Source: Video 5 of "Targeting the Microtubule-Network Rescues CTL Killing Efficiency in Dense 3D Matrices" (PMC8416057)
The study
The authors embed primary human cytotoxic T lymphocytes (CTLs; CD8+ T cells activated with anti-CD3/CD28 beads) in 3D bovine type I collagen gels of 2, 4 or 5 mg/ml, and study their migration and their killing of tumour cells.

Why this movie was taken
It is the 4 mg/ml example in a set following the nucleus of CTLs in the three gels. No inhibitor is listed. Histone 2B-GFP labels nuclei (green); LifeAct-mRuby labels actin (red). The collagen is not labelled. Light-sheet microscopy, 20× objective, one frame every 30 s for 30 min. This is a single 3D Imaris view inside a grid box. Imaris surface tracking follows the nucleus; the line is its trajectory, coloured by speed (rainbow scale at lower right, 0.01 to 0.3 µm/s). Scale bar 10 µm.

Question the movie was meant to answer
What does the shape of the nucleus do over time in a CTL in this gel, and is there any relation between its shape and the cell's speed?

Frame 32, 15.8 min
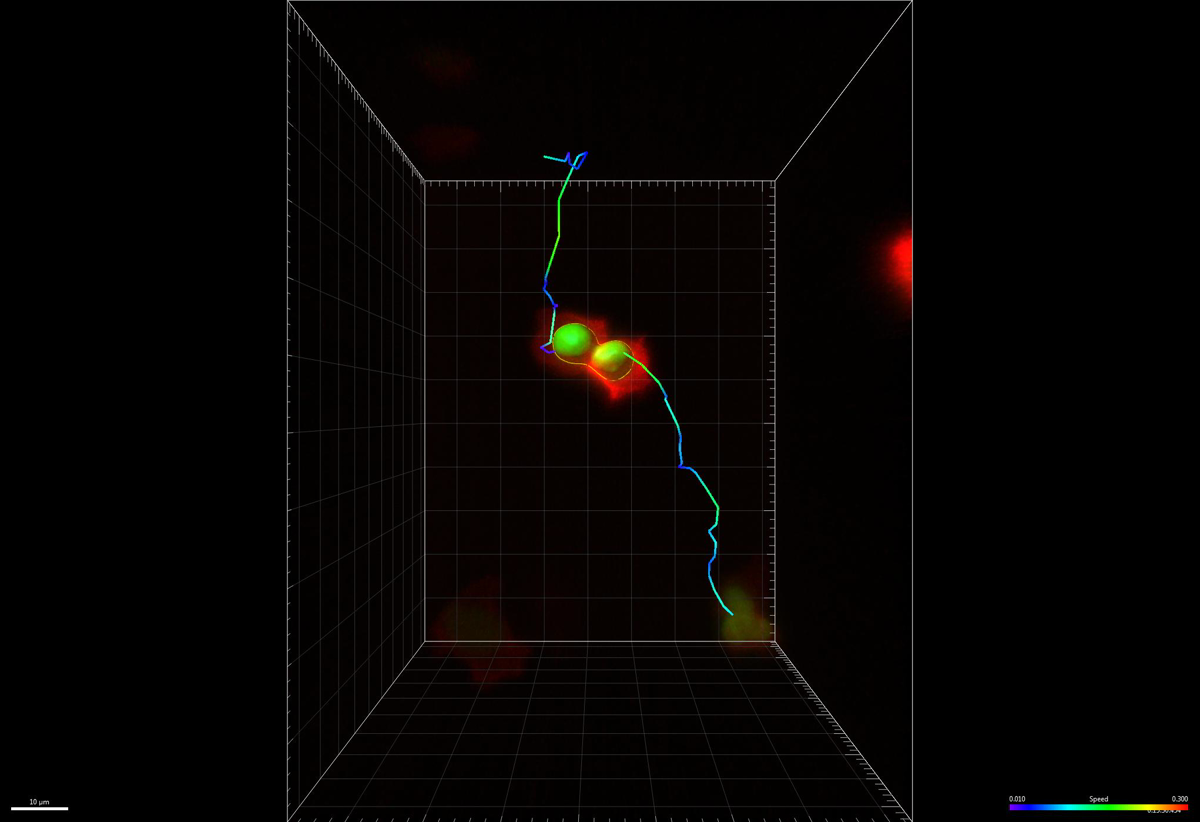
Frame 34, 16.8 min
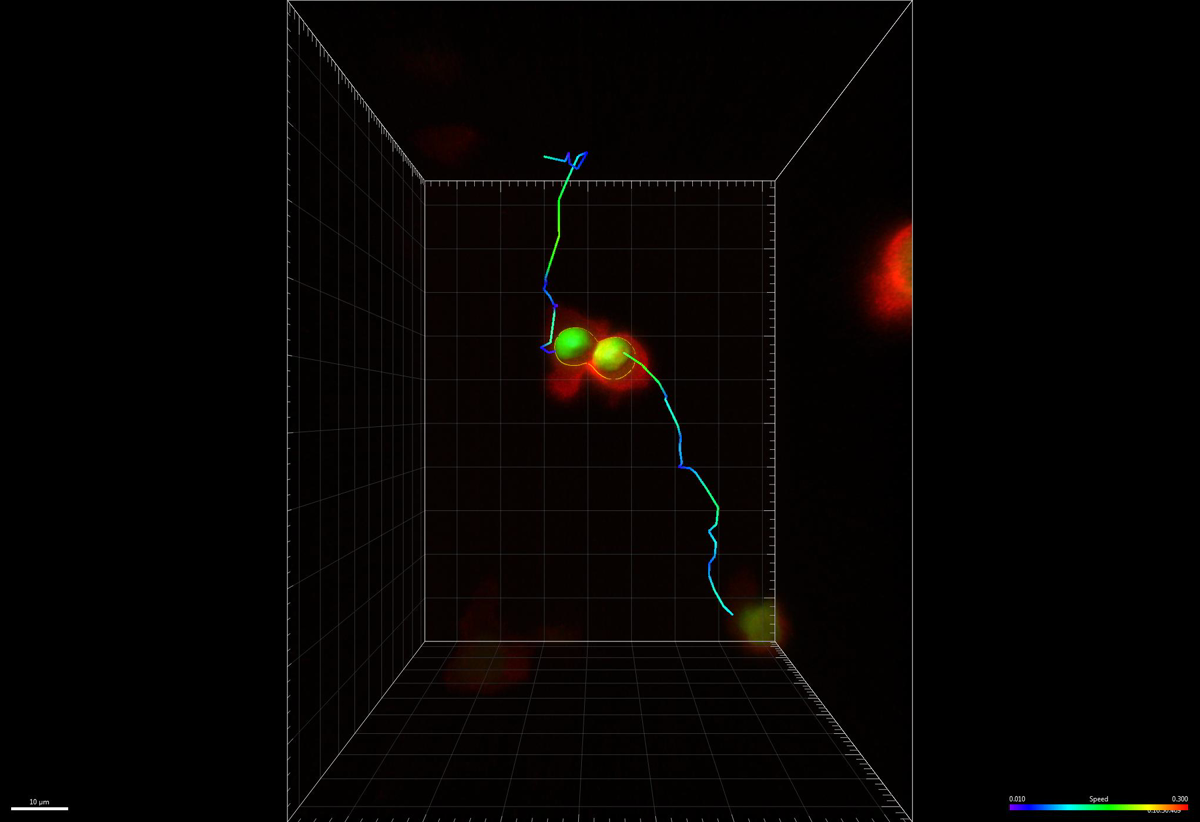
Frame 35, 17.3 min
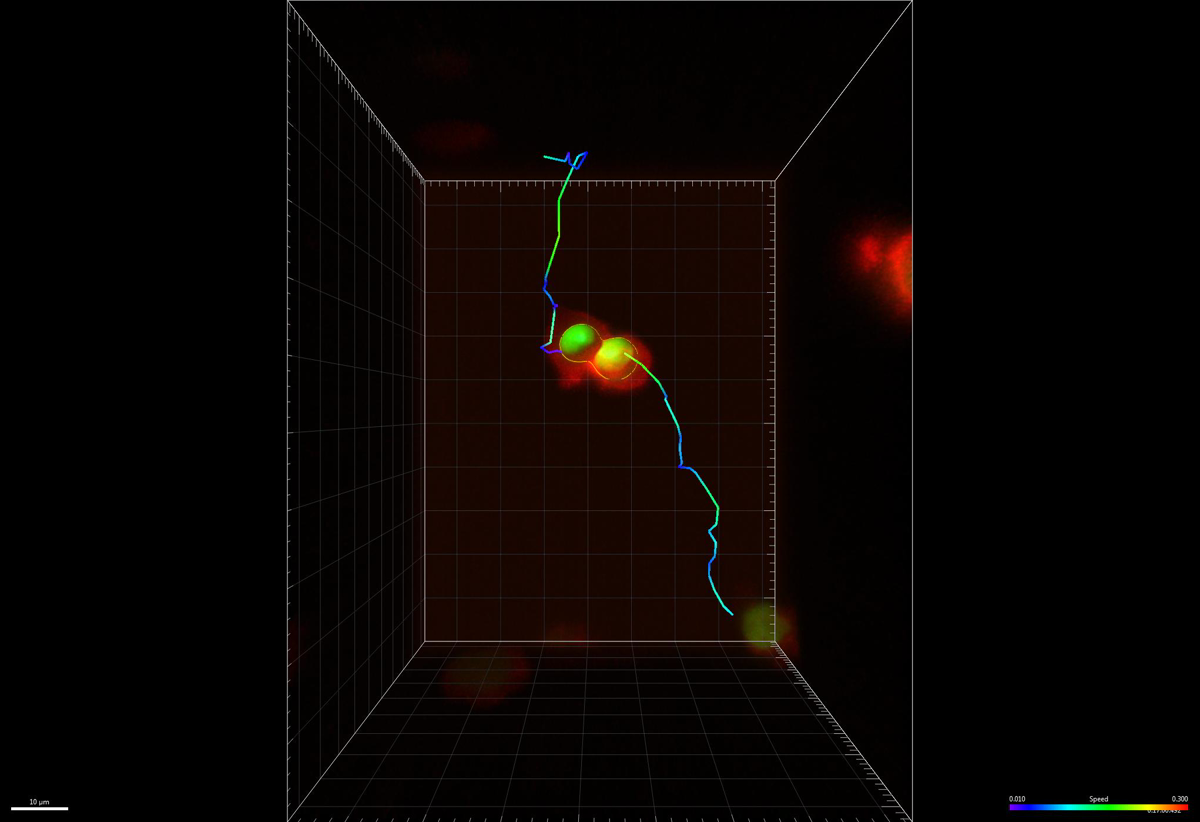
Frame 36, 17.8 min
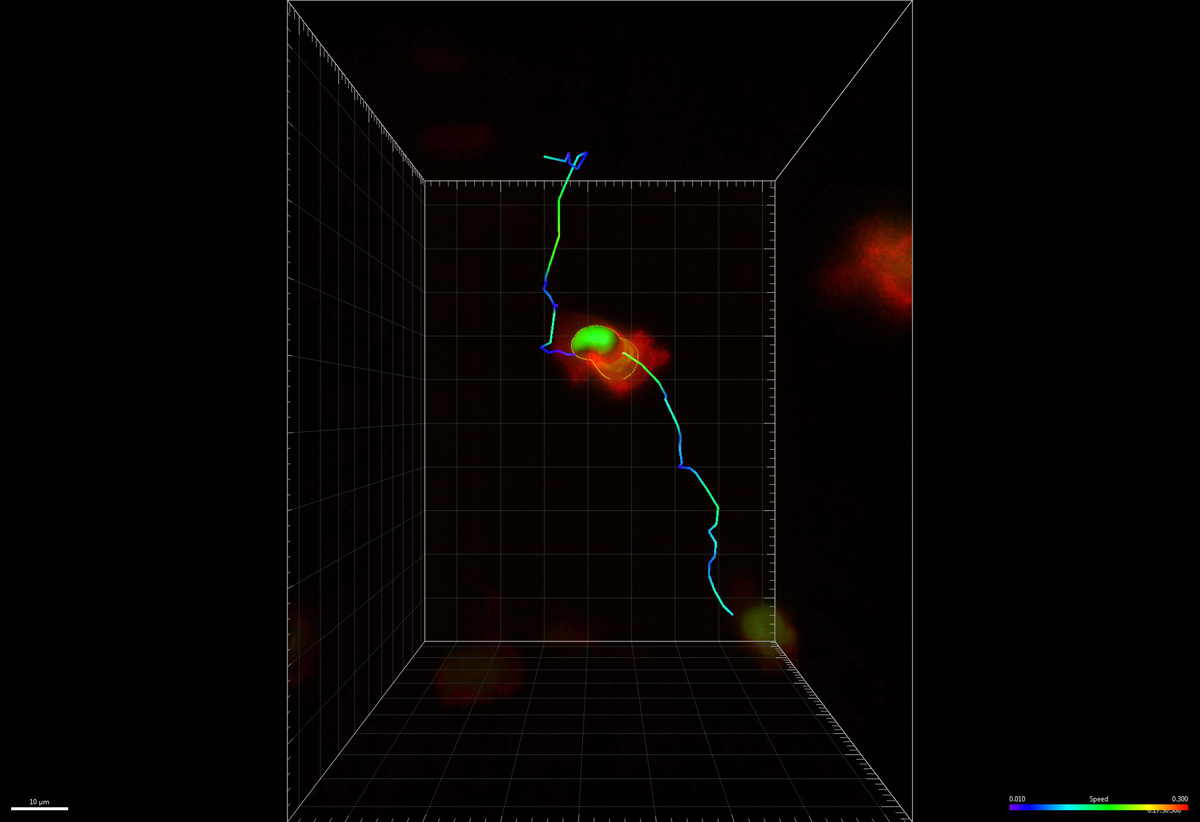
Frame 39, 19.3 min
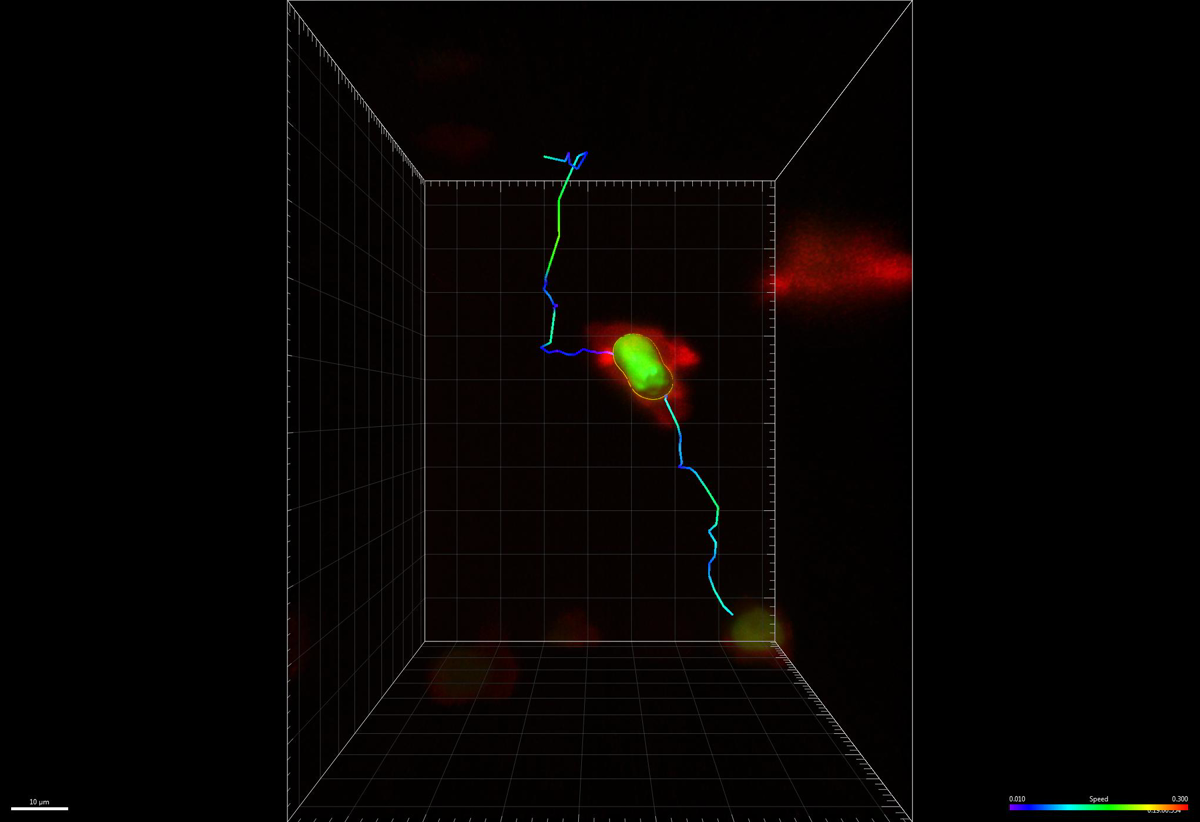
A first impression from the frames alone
The stalled dumbbell nucleus is freed by its neck opening, not by the rear lobe draining through it. Frames: the front lobe grows as the rear lobe shrinks until about 15.8 min. The two lobes then stay nearly equal (about 7 µm each) for about 1.5 min. At 17.8 min the rear lobe moves about 2 µm toward a nearly stationary front lobe and the neck widens from about 4 to 6 µm. By 18.3 min the nucleus is one compact body. At 25.4 min, in contrast, a small rear lobe follows a large front lobe through a narrower neck that stays narrow until the end. Established: half-transfer is a plausible point of greatest resistance for an elastic body in a pore. Inference: release came when the constriction gave way, by fibre yielding, by relaxation of an actin band made by the cell, or by a rise in contractile force past a threshold. F-actin is enriched at the neck, so a cell-made constriction is not excluded; the notes treat the neck mainly as a collagen pore.

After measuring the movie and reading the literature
Squeezed T-cell nucleus: waist opening or tilt undecided
In one killer T cell, the back half of a squeezed nucleus kept emptying through a 4 µm waist until the last frame before release, and the release itself, caught in one intermediate picture, fits an opening waist and a tilting nucleus about equally well.

The deciding test, lobe volume and waist area in 3D, cannot be run on this rendered movie, and the 2D test I could run does not decide. What follows concerns one cell and one release of three clear ones in this movie.

The nucleus of a killer T cell in dense collagen often becomes a dumbbell as it passes a narrow place. The first reader proposed that in one long stall the two halves sat equal and that the nucleus escaped because the waist opened, not because the rear half drained.

I traced the yellow outline that Imaris draws round the whole nuclear surface; bright green is only the part not hidden by actin. The dumbbell is real, with a waist of 4.1-4.8 µm over frames 27-35. The rear lobe did drain: its area fell from 67 to 37 µm², including from 44.5 to 36.8 during the supposed pause, while the front-to-rear ratio passed from 0.88 to 1.18. Movement did slow, to 0.3 µm per frame. So it is a slow crossing of the half-way point, with at most one still step.

The rest was quick. Over frames 35-37 the nucleus shortened from 13.9 to 10.0 µm, mainly from the rear. The notches stood 5.8-6.3 µm apart at frame 36 and were too shallow afterwards. A tilted, unchanged dumbbell predicts the areas at frames 36-38 within about 1 µm², but too narrow a notch and too narrow a body. An opening waist, modelled as an in-plane body of constant volume, fits frames 36 and 38 equally well and misses frame 37 by 6.3 µm², about one pixel of outline. The front lobe vanishing behind actin and an actin line at frame 38 favour some tilt; the lost notches favour opening. Draining between frames is also possible.

The other two releases do not help: near-equal lobes at frame 10 and a small rear lobe at frame 51 each become compact within one frame. In 0 of 2 other movies did I find a second case; in Movie 6 a small lobe disappears after hanging on a 2 µm neck, with no opening seen. LifeAct gives no mechanism, being confounded by occlusion and a display offset.

The source reports hourglass nuclei and neck diameters, and Figure 3A shows ordinary draining; Figure 4 does not address release. Slowing, gliding, rear release and rounding with a speed peak are published (PMC6627020). Only the waist opening would be new, and it is unproven, so I score this low.

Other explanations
Tilt and opening compete for frames 35-38 only and can mix.
1. Tilt of an unchanged dumbbell (about 35% main cause). Predicts area 72.2, 60.6, 73.5 at 36-38; observed 73.2, 61.6, 73.0. Predicts notch 5.4 µm at 36; observed 5.8-6.3. For: front lobe drops behind actin at 36; LifeAct line across a two-part nucleus at 38. Against: needs about 45° in 30 s and 65° by 60 s; notches nearly gone at 38; predicts width 7.5 at 37-38, observed 8.1 and 8.0.
2. Neck opens and the body shortens in plane (about 40%, by any cause). A constant-volume ellipsoid predicts area 74.1, 67.9, 75.0 and width 7.9, 8.6, 7.8 µm at 36-38; observed 73.2, 61.6, 73.0 and 7.7, 8.1, 8.0. It fits 36 and 38 as well as tilt does and misses area at 37 by 6.3, about one pixel of outline (5.8). For: shallow notches at 37-38. Against: one intermediate frame; collagen unlabelled.
3. Fast draining of the rest between frames (about 25%): not sampled at 30 s.
Causes of rival 2: collagen yielding, untestable. Relaxation of neck actin: mid rim 136, 112, 91 at 34-36, but frame 35 has the display offset, the bright patch persists at 36, and the rim is 146 and 145 at 37-38. Rear contraction: rear LifeAct flat at 61-68; myosin not imaged.

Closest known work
PMC6627020 (opened passages; nearest): proposed cycle of local prolapse with slowing, gliding through the pore, rear release with rapid forward push and rounding; rounding coincided with speed peaks in HT1080 cells in collagen. Same sequence; differs in cell type and credits elastic recoil. Left as new: only whether the waist itself opens at release, which is unproven here.
PMC8416057 (source, opened passages): same hourglass nuclei; no release mechanism.
PMC4796365 (opened passages): dendritic cells gather Arp2/3 actin around the nucleus in constrictions, with a locally thinner nucleus. Same actin at the neck; actin helps passage there.
PMC12307229 (opened passages): central actin ahead of the nucleus transiently dilates the path; differs in actin position, with substrate displacement measured.
PMC11338266 (opened passages): deformation barrier at channel entry, then acceleration, in breast cancer cells; no mid-transfer stall in the passages read.
Found in search, not opened: PMC9376816, PMC8177636.

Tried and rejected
First crops cut off the nucleus and were redone. Sizing lobes from bright green was dropped: the front surface vanishes by occlusion at frame 36. The first tracer jumped to grid ticks and was constrained. Automatic necks at 36-39 and notch pairs at 35 and 37-39 picked wrong points. I first read the agreement of tilt with area as favouring tilt; the in-plane opening model run afterwards fits nearly as well, so that reading is withdrawn. In a check the traces of Movie 6 frame 50 and main frame 9 failed in part and are not used; main 41-42 have only weak notches and are not counted as a release. Rim intensity cannot settle mechanism because of occlusion and the offset at frame 35.

